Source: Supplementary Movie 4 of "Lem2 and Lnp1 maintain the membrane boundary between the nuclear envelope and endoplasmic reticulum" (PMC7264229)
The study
The authors delete the genes for Lem2, a protein of the inner nuclear membrane, and Lnp1, a protein of the endoplasmic reticulum (ER), singly or together in Schizosaccharomyces pombe, and test what the two proteins do for the nuclear envelope and ER. This yeast divides by closed mitosis, without nuclear envelope breakdown.

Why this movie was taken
It is one of a set following a nuclear protein in living wild-type, single-mutant and double-mutant cells. Here the cells lack Lnp1 only (lnp1Δ). Green is GFP-GST-NLS, a reporter carrying a nuclear localization signal. Magenta is two mCherry proteins shown in one colour: Ish1, a nuclear envelope marker, and Atb2, used to show the mitotic spindle. Single panel; each frame is a maximum-intensity projection of optical sections 1 µm apart, denoised and deconvolved. One frame every 5 min; the printed clock (h:min:s) runs from 00:00:00 to 05:20:00. Scale bar 10 µm.

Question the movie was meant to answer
Where is the nuclear reporter in lnp1Δ cells as they grow and divide, and does its distribution between nucleus and cytoplasm change over time?

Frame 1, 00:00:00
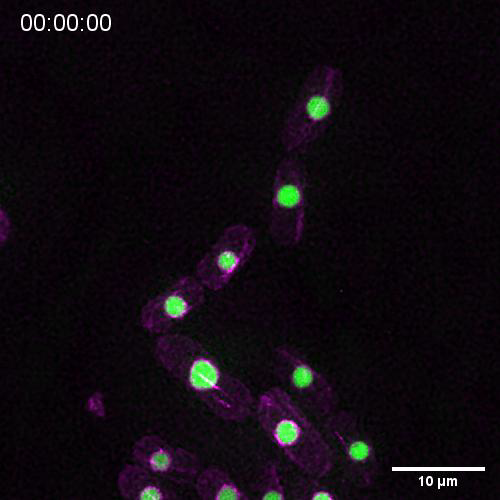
Each fission yeast cell keeps its nucleus inside a double membrane continuous with the ER, and nuclear pores are the normal route through it. Import receptors recognise the NLS and carry GFP-GST-NLS inward. GST pairs the molecules into a complex probably too large to diffuse back out quickly, so nuclear enrichment reports both active import and a sealed envelope. Closed mitosis tests that seal, because the spindle elongates inside the nucleus while the membrane must stretch, divide and stay intact. These cells lack Lnp1, known from other work to act at ER tubule junctions, but retain Lem2; the movie asks whether Lem2 suffices to keep the reporter in.

At the start, compartmentalisation is intact. Every clearly visible cell has one rounded nucleus packed with reporter, its cytoplasm is close to background, and Ish1 outlines many of the nuclei. Nuclear brightness differs between cells, probably through expression level. Most cells look to be in interphase, some with faint cytoplasmic Atb2 bundles. One cell, about 14 µm long with the largest nucleus, has a straight Atb2 bar lying across that nucleus. The bar runs well past the nuclear rim into the cytoplasm, so it is probably an interphase microtubule bundle passing over the nucleus in this projection, not an intranuclear spindle. Its nucleus, too, is filled with reporter.

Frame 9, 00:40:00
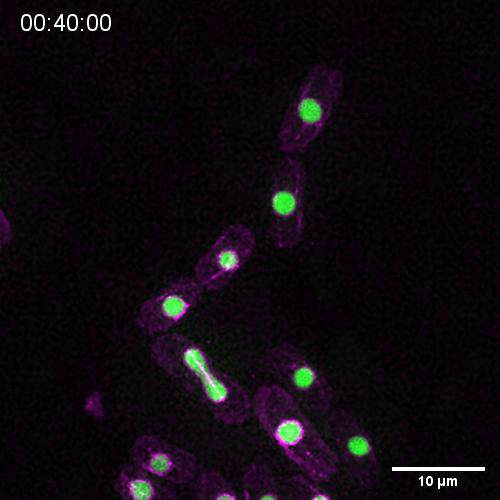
The long cell has gone through mitosis as far as anaphase B without visibly losing its reporter. The Atb2 bundle seen over its nucleus at the start was gone by 5 min, and a compact bright Atb2 structure, probably the early spindle, appeared inside the nucleus around 25 min. By 35 min the spindle spans the nucleus at an angle to the cell's long axis, its poles apparently pushing the envelope out of round. Five minutes later it has roughly doubled to about 6 µm and lies along the cell axis, with the nucleus drawn into a dumbbell.

Sliding of antiparallel microtubules in the midzone probably drives this elongation, and cell shape probably helps align the spindle. GFP-GST-NLS fills both lobes and the bridge while the cytoplasm stays dark, so no large leak is evident without Lnp1. The neighbours remain in interphase with filled nuclei.

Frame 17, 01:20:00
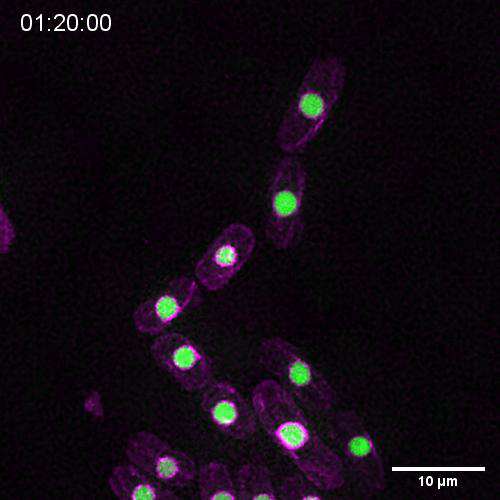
The dividing cell finishes mitosis and cytokinesis, and both daughters inherit a reporter-filled nucleus. By 45 min spindle elongation has doubled the separation of the nuclear masses to about 9 µm. They are already round, joined by a thin Atb2-positive thread with no visible reporter. In other work, the envelope breaks down locally in this midregion during anaphase (PMC11148042), so the bridge can open while the daughter nuclei stay sealed. The cytoplasm stays dark here, consistent with such sealing, though 5 min sampling could miss a brief leak.

A short Atb2 crossbar at the cell middle probably marks microtubules nucleating at the division site. By 50 min the nuclei are about 10 µm apart and the spindle is gone; Atb2 now lies as a bar across the cell middle, then persists there as spots, probably the post-anaphase array. The nuclei then move back to about 7 µm apart by 65 min, probably pushed by its microtubules. By 80 min the daughters are distinct cells with rounded new ends. The clearly visible neighbours stay undivided, their nuclei still filled.

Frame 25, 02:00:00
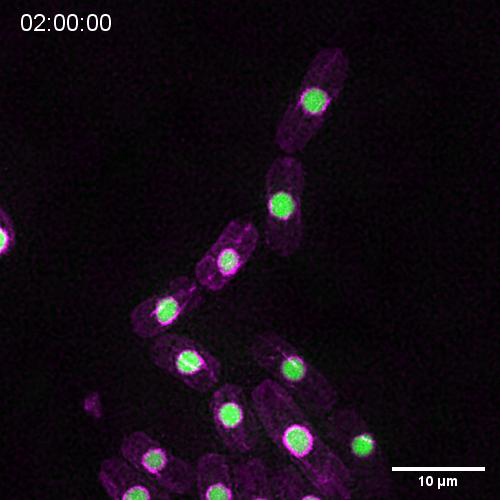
Most cells spend this interval in interphase growth, so it chiefly tests reporter retention during interphase nuclear transport rather than spindle-driven stretching. GFP-GST-NLS stays concentrated in every clearly visible nucleus, including the recently born daughters, while the cytoplasm remains dark. Steady import through a sealed envelope therefore seems to persist without Lnp1, with no delayed leak following the earlier division.

The uppermost cell lengthens from about 11 to 12.5 µm, mostly at the end away from its neighbour, as expected for polarised tip growth. Atb2 bundles appear, reach toward cell ends and vanish between successive frames, consistent with interphase microtubules growing and collapsing. They probably deliver polarity cues to the tips and push on nuclei to keep them central. At 120 min several nuclei carry Atb2 bars. Those that continue into the cytoplasm are probably such bundles. The exception is the cell with barely detectable Ish1 beside the longest cell, where a short, bright Atb2 streak newly lies within the nuclear outline and may be an early spindle. The longest cell, with a large, strongly Ish1-outlined nucleus, shows no clear spindle.

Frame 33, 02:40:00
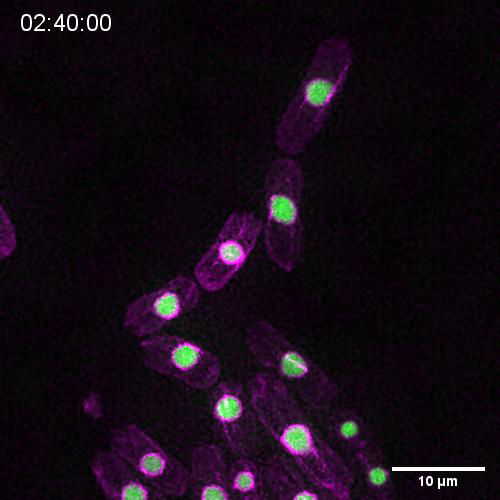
A second mitosis runs to completion in the clear part of the field, in the cell with barely detectable Ish1, and again shows no visible loss of reporter. The Atb2 streak on its nucleus at 120 min was the start of the spindle: a bar crosses the nucleus at 125 min, and at 130 min nucleus and spindle are one reporter-filled rod. By 135 min anaphase B has separated two round, filled nuclei by about 6 µm, joined by an Atb2-positive spindle; they reach about 9 µm at 140 min. The spindle is gone by 145 min, Atb2 spots later lie between the nuclei, and these return to about 6 µm apart, repeating the earlier post-anaphase sequence. Cytoplasm stays dark.

Another division shows at the colony's lower edge. There a small, filled nucleus enters view at 140 min and trails a thread at 140–145 min, its sister lying out of view.

A neighbour about 12 µm long holds an Atb2 bar confined to its nucleus from 155 min, probably a pre-anaphase spindle. The longest cell remains undivided; cytoplasmic bundles meet its intermittently tapered nucleus, probably deforming the envelope without breaching it.

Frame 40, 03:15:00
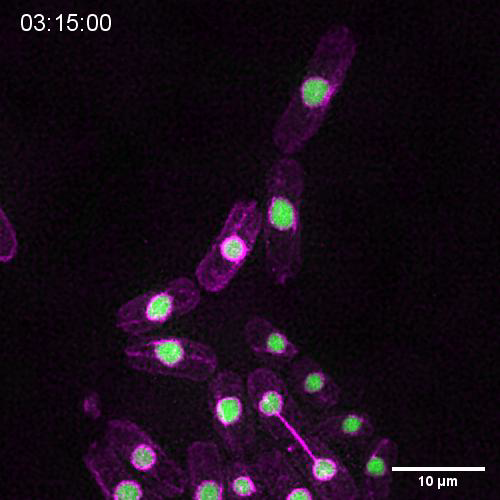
Two more cells complete nuclear division, and neither shows a clear release of reporter into the cytoplasm. The neighbour's intranuclear bar at 160 min is confirmed as a spindle: anaphase B takes its nuclei from about 4 µm apart at 165 min to more than 9 µm at 170 min. They draw back to about 6 µm as separate daughter cells form.

The longest cell probably enters mitosis by about 180 min, when a bar lies obliquely across its distorted nucleus. At 190 min Ish1 outlines a continuous dumbbell containing reporter; by 195 min two round nuclei sit about 9 µm apart, joined by a bright thread without visible reporter. Atb2 and Ish1 share a channel, so the thread may be spindle, membrane bridge or both.

Anaphase nuclei look somewhat dimmer, and the neighbour's brighten again later. In both cells, though, the summed projected signal of the two new nuclei matches the parent's to within about 10%. Reporter spread over a larger nuclear outline therefore explains the dimming better than a leak, although a projection cannot exclude a small loss. The upper cells keep growing in interphase, their nuclei filled.

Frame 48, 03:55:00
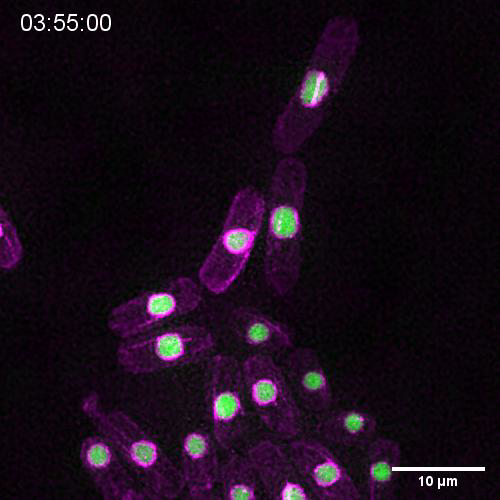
Mitosis spreads through the group, and each nucleus that divides still keeps its reporter. In the longest cell the joining thread reaches its full extent by 200 min, holding filled nuclei about 13.5 µm apart. It is bent, with a short Atb2 arm near midcell, probably new post-anaphase microtubules. By 205 min the thread is gone and bright Atb2 remains at the division site. The nuclei settle about 11 µm apart and the daughters become distinct cells, supporting a spindle as at least part of that thread.

Two cells at the colony's lower edge also enter anaphase: bars span elongated nuclei at 215 and 220 min, then one round, filled nucleus in each trails a thread. Their sisters lie out of view.

The uppermost cell, which has grown to about 15.5 µm, now enters mitosis. A bright intranuclear spindle is clear by 230 min and spans its slightly stretched nucleus by 235 min, with the cytoplasm still dark. Repeated sealing without Lnp1 suggests that Lem2 and other factors suffice.

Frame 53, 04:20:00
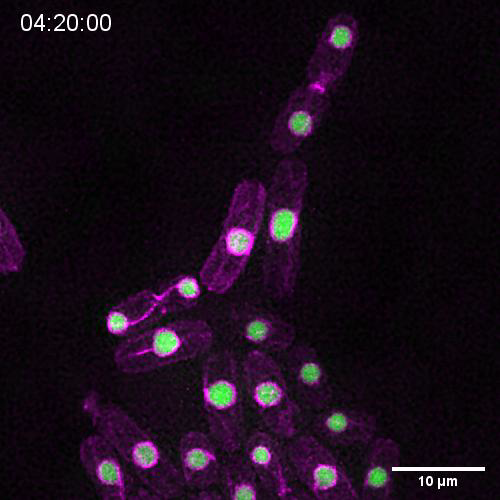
Two clearly visible nuclei and one at the colony's lower edge complete anaphase, again without a visible cytoplasmic rise in GFP-GST-NLS. In the uppermost cell, spindle elongation moves the nuclei from about 4 µm apart at 240 min to 10 µm at 245 and nearly 13 µm at 250. Atb2 crossbars appear at midcell, the joining thread disappears, and a narrowing division site carries bright Atb2 by 260 min.

The smaller, strongly Ish1-marked cell has an intranuclear bar at 240–245 min and a reporter-filled elongated nucleus at 250, which becomes two round nuclei about 8 µm apart at 255. These reach opposite cell ends, and by 260 min their thread is bent. Continued spindle extension against those ends may buckle it, or slack bridge membrane may contribute. This cell divides at only about 11 µm, well short of the uppermost cell, so visible length alone predicts mitosis poorly here.

Reporter dims in the uppermost cell's nuclei during anaphase, then partly brightens. Its two nuclei together still carry the parent's summed projected signal to within about 5%, so nuclear reshaping is a better explanation than leakage followed by reimport.

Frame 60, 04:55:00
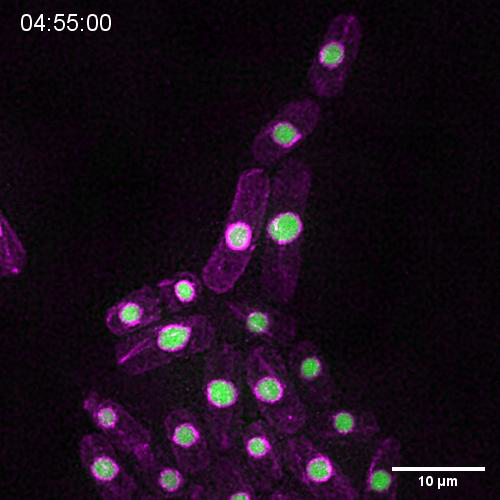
Another mitosis completes at the colony's lower edge, while the two preceding divisions finish cytokinesis, all without visible cytoplasmic accumulation of GFP-GST-NLS. The lower-edge cell has an Atb2 bar in its nucleus by 270 min, probably a spindle, and at 275 its nucleus is a reporter-filled rod. By 280 min two round, filled nuclei lie about 7 µm apart on a thread, reaching about 11 µm at 285. The thread is gone by 290, and Atb2 marks midcell as the nuclei draw slightly together. These daughters look dimmer than most neighbours, but their parent was already among the dimmest nuclei in the field, and together they carry about its summed projected signal. Their dimness therefore points to low expression, with no sign of a large loss.

The small cell's bent thread largely disappears by 265 min, and its nuclei retreat from the ends, from more than 8 µm to about 5 µm apart by 285, consistent with spindle disassembly followed by microtubule repositioning. It and the uppermost pair become distinct cells.

Elsewhere, Atb2 bundles run past filled nuclei into the cytoplasm and one nucleus tapers, suggesting interphase microtubules deforming the envelope without breaching it.

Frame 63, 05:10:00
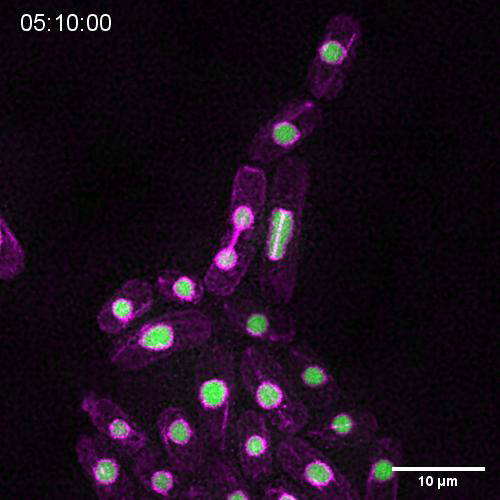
Two neighbouring cells carry their nuclei into anaphase, giving two stages of closed mitosis without visible escape of GFP-GST-NLS. In the longer cell, a short Atb2 structure, probably the early spindle, is present at 295 min. It crosses the nucleus by 300 min and its pole pushes out one corner by 305, but then extends much faster, reaching about 5.5 µm at 310. This fits a slower pre-anaphase phase followed by anaphase B. The envelope stretches along the spindle, still filled with reporter.

The cell beside it, rich in Ish1, goes from a wedge-shaped nucleus at 305 min to two round nuclei about 5 µm apart at 310, joined by a bright thread without visible reporter. The wedge was probably deformed by spindle poles. Its daughter nuclei look dim, but the parent already did beneath strong Ish1 signal, so dimness alone does not indicate leakage.

Bars over some other nuclei at 300 min vanish by 305, so they were probably interphase bundles.

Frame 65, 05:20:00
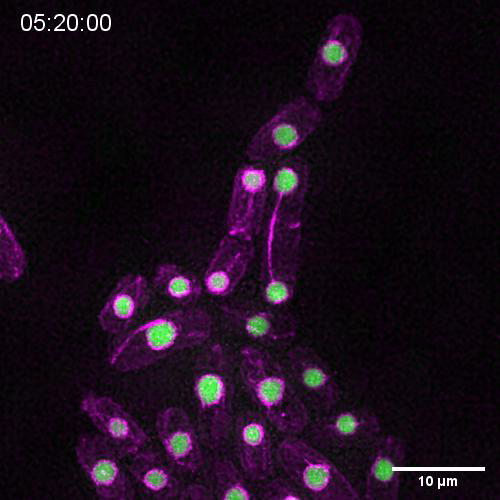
Both anaphase cells finish separating their nuclei, and the reporter stays inside all four daughters. In the longer cell, the stretched nucleus resolves by 315 min into two round nuclei about 7 µm apart, and continued anaphase B drives them to about 12 µm by 320. The joining thread is now bowed and the nuclei sit at the cell ends, consistent with the spindle buckling under compression. A short Atb2 arm at the midcell cortex probably marks new post-anaphase microtubules.

The Ish1-rich cell is slightly ahead: its nuclei reach about 10.5 µm apart at 315 and nearly 12 µm at 320. Its thread has then gone, bright Atb2 sits at a narrowing midcell, and bundles run toward the nuclei, which have not yet moved back.

Elsewhere a curved bundle hugs a large, filled nucleus. Across 5 h 20 min, GFP-GST-NLS remains nuclear through growth and repeated divisions, so Lnp1 alone seems dispensable for this barrier, although leaks shorter than 5 min could be missed.

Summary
Import receptors concentrate GFP-GST-NLS inside the nucleus, and the nuclear envelope must hold it there while an intranuclear spindle stretches and divides that envelope. In lnp1Δ cells this held throughout. At 0 min every clearly visible nucleus was filled. One long cell divided its nucleus between about 25 and 50 min. A second followed at 120–145 min, with another at the lower edge (140–145), then its neighbour at about 155–175 and the longest cell at about 180–205. Mitoses then spread to more lower-edge cells and the uppermost and small cells (215–290 min), and two neighbours were separating their nuclei at 310–320.

The sequence repeated: a short bar crossed a nucleus, anaphase B pulled the nuclei apart within 5–10 min, a thread joined them and disappeared, and Atb2 gathered at midcell as division proceeded. In several cells the nuclei then moved back inward, probably pushed by post-anaphase microtubules. Between mitoses the cells elongated, and microtubule bundles probably deformed some nuclei without visible leakage.

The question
The reporter is nuclear in lnp1Δ cells during both growth and division, and its distribution shows no leak. In the displayed signal, cytoplasm around each nucleus averages about 5% of nuclear brightness and never clearly exceeds 10%, close to wild type (about 4%) and lem2Δ (about 4%) in the sister movies. In the double-mutant movie the same measure has a median near 15%, and more than a third of the measurements exceed 20%. Nuclei dim by about 17% over the movie, as in wild type, so photobleaching is a likely cause. The cytoplasmic share drifts only from about 4 to 6%, as nuclei dim and the colony crowds. Some nuclei dim at anaphase, but each dividing pair measured keeps its parent's summed projected signal to within about 10%, as in wild type.

The movie therefore answers clearly: neither lasting leaks nor transient ones like those that 5 min sampling reveals in the double mutant appear here. Smaller or briefer leaks could still be hidden in denoised projections. Because either single mutant retains the reporter and the double mutant does not, Lem2 and Lnp1 probably back each other up.

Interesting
1. Dividing nuclei gain too little membrane to keep their volume, but this looks normal. The two daughters have about 1.06–1.28 times the parent's apparent surface, and 0.77–1.03 times its volume; wild-type divisions give 1.07–1.15 and 0.78–0.88. Equal daughters need 1.26 times the surface to conserve volume. Limited membrane, nucleoplasm lost through the bridge, or blur and projection may explain it. Elsewhere lnp1 deletion did not alter nuclear size while Lem2 was present (PMC6478680), and mitotic surface grew by about 33% in wild type (PMC4728079), so underestimated area is plausible. Confidence is low; three-dimensional volumes would test this.

2. Late anaphase threads bow once nuclei reach the cell ends (260 and 320 min). Wild-type threads bow too (0 and 280 min of its movie), so this is not caused by losing Lnp1. Spindles may keep pushing and buckle, though slack bridge membrane is possible. Separately coloured Atb2 and Ish1, with laser cutting of the spindle, would distinguish these.

3. Dividing lnp1Δ cells vary in length, from about 11 to 17 µm, whereas four wild-type cells divided at about 11–12.5 µm. The short cell is thus ordinary and the long ones stand out. Loss of Lnp1 may loosen size control or delay mitosis, but few cells, tilt and growth conditions could also explain it. Confidence is low. Measuring division length in many wild-type and mutant cells would tell.

